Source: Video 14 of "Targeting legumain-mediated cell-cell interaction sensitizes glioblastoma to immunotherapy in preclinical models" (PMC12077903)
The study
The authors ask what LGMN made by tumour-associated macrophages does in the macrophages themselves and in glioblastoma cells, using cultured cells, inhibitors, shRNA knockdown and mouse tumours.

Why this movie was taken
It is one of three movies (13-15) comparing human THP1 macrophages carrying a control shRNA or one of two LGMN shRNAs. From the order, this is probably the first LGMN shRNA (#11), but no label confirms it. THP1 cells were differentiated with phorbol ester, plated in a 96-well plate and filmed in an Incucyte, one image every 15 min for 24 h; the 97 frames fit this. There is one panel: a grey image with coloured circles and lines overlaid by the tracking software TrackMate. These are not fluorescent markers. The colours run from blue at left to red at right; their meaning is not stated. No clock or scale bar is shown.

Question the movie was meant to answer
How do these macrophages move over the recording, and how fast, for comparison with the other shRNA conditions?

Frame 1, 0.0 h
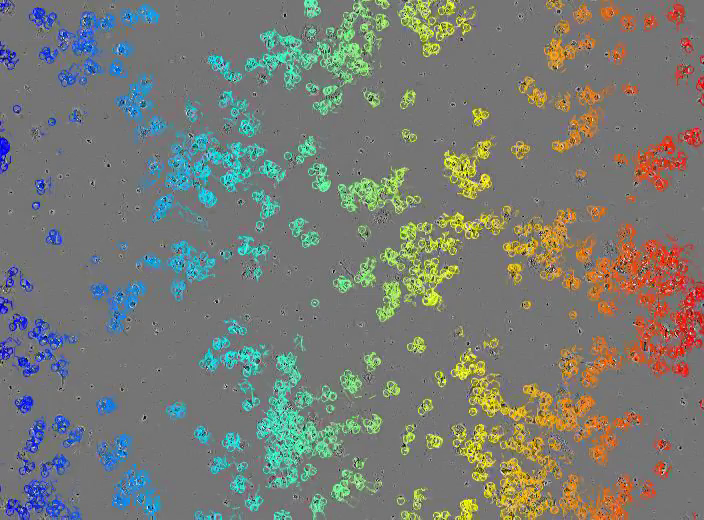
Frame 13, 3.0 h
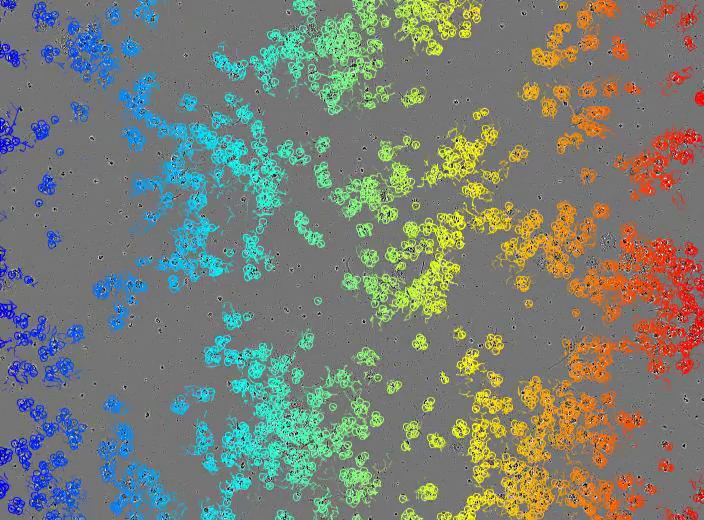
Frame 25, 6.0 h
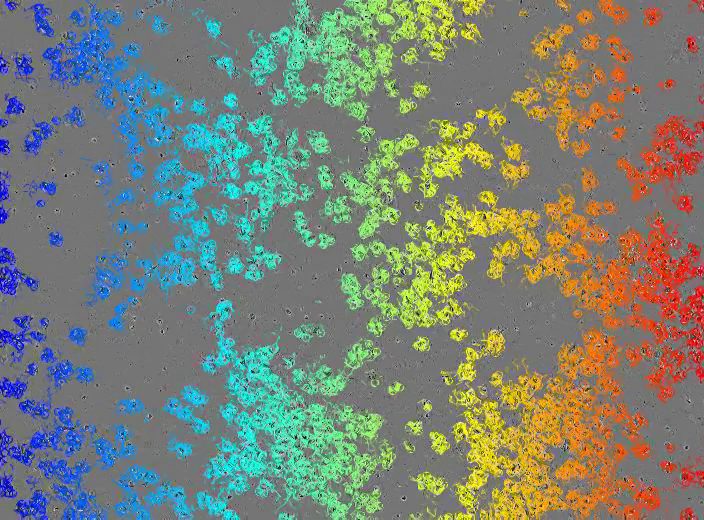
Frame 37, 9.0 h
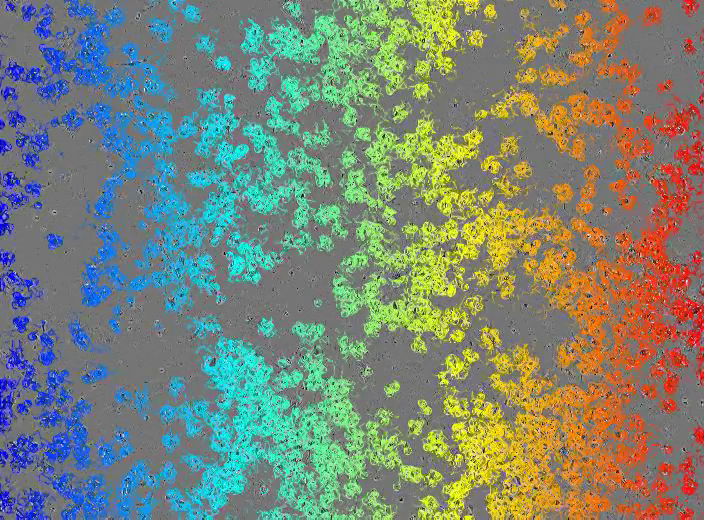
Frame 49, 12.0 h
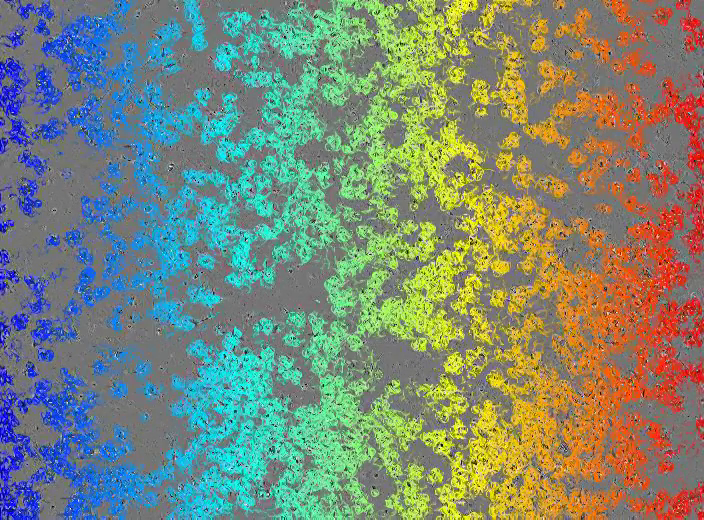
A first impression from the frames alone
Isolated cells hop a few circle widths and then stay parked for hours. Between about 2 and 4 h the small upper-right group shifts by a few circle widths, with a bundle of nearly straight track lines, then holds almost the same place until about 10 h. Just below the neighbouring island, ground that carries only track lines at 3.25 h holds a compact group by 4 h, which then hardly moves until about 6.75 h. This looks like intermittent run-and-rest motility and not steady wandering, so one mean speed would hide both phases. A cell landing from suspension or a tracking link jump could mimic a hop. The notes report that isolated groups barely move but do not describe brief hops.

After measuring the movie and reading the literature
One macrophage hop, then hours of stillness
One isolated macrophage really does jump about one cell width in 45 minutes and then sits almost still for about six hours, but such jumps are no commoner than chance predicts across the tracked cells, and the second reported "hop" looks like one outline coming apart into two.

The population test came out against the reader's interpretation. If macrophages alternated runs and rests, many tracks should contain a move too large for ordinary wandering. Only 8 of 114 isolated tracks here, 9 of 163 in the presumed control and 10 of 137 in the third movie pass a 5% threshold, about what chance gives. Repeated large moves occur in at most 1 of 114, 3 of 163 and 1 of 137. The same test does flag the clear hop below.

That hop is real. Enlarged, each 'group' is one cell-sized rosette carrying several TrackMate circles. The upper-right cell moves about 22 px, just over its own width, between frames 12 and 15 (45 min), with intermediate positions visible. From frame 17 to frame 40, nearly six hours, it stays mostly within 2-3 px. Nearby debris does not shift during the hop, and the starting place empties as the new one fills. A landing cell, a false link and a stage jump are unlikely. Why it moved is not seen.

The second event is different. The group that replaces bare track lines by 4 h lies below the upper right island. One compact rosette at the island's edge becomes two in contact by frame 15, which move apart in opposite directions by frame 17. Coloured area nearly doubles. Division is possible: the paper counts most THP1 cells as proliferating. But PMA strongly suppresses THP-1 cycling, the rosette was already large for one cell, and no mitotic figure can be resolved, so two overlapping cells separating is almost as likely. The lower cell then creeps and is not strictly parked.

The lines on empty ground are a display effect: they appear on the future path before the cell arrives.

Resting itself is common: 67-78% of two-hour windows of isolated blobs stay within 5 px in the three movies. After visual checking I accept one hop-then-rest event in each; the control's overlaps frame jumps. Kurtosis and step-length correlation did exceed their nulls, which favours the reader, but link errors and frame jumps feed both. Nothing separates knockdowns from control, and crowded cells were not tested.

The paper plots one 'Med. Speed' value per sample and, in the passages read, describes neither pauses nor hops. Mode switching is already known in dendritic cells. What remains is one clear hop, one separation of uncertain cause and mostly stationary cells, so interest is low.

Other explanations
1. Stage or frame jump: under 5% for the upper-right cell (debris steady). Real elsewhere: Video 15 frames 43/44 (debris -15 then +13 px), Video 13 frames 19/20 (-13/+14) and 31/32 (-15/+12), main 33/34 (-10/+7); they made false hops in my first test.
2. Wrong track link: excluded for the upper-right cell by visible intermediates and emptied origin; explains other automatic hits (main frames 4 and 18, Video 15 frame 5 at (612,128)).
3. Cell settling from suspension: about 5%; a source rosette is present beforehand at both sites.
4. Second site. Division, about 50%: for, one to two rosettes in 30 min, opposite displacement, coloured area nearly doubled, and most THP1 cells counted as proliferating by CellTrace. Against: no metaphase or furrow resolved, edge of an island, PMA known to block THP-1 cycling, and the pre-split rosette (about 270-285 px) was already near the upper quartile of isolated blobs (277 px; median 200), which also fits two overlapping cells. Two overlapping cells separating, about 40%. One cell crawling out, about 10%.
5. Regular two-state run-and-rest motility: about 10%. Repeat episodes are at most 1 of 114 tracks in this movie, uninspected. Tracks of isolated blobs only, so crowded cells are untested.
6. Steady wandering with one step size: fits the population (7.0% of tracks exceed the 5% threshold); poor fit only for the one selected cell.

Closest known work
Nearest opened: PMC10110959, bone-marrow dendritic cells switching between slow-diffusive, slow-persistent and fast-persistent modes. Same: intermittent single-cell motility. Different: cell type, much faster speeds, many switches per cell. Left as new after it: a single hop in one THP1 macrophage, which is an anecdote.
PMC11687909 (opened): motility patterns of murine bone-marrow macrophage subtypes; the one passage returned did not describe pauses.
PMC7347797 (opened): PMA sharply reduces THP-1 S-phase entry and blocks G2/M, with a small resistant subset; counts against division.
PMC8257581 (opened): no passage matched my search words.
Abstract only: PMC5747518, T cells pause with calcium signals; PMC4491834, time-varying random walks of tumour cells; PMC6930372, LGMN knockdown in THP-1/Raw264.7, transwell only.

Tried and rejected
Debris-only phase registration for every step: too noisy (it raised step medians in all movies), used only for large jumps. Median-displacement correction gave similar step medians (1.25 control, 1.22, 1.22 px); uncorrected values were higher in the control (1.81 against 1.45 and 1.68). Linking differed between the runs and the correction removes only common motion, so I do not claim the published speed difference is an artefact. Automatic split counting found 2, 2 and 1 candidates, several of them touching neighbours or trailing lines, so no division rate is given. Fixed-box saturation mixes spots with lines. My earlier statement that no cell repeats a run/rest cycle was too strong: up to 1 of 114 tracks here has two or more moves, uninspected. The earlier 'hop-then-park' test without frame-jump correction gave 0, 4 and 3 hits (control, main, Video 15), most false on inspection. The Gaussian null uses each track's own rms, which includes its hop, so it is conservative. Not possible: raw images without overlay, micrometre scale, replicate wells.

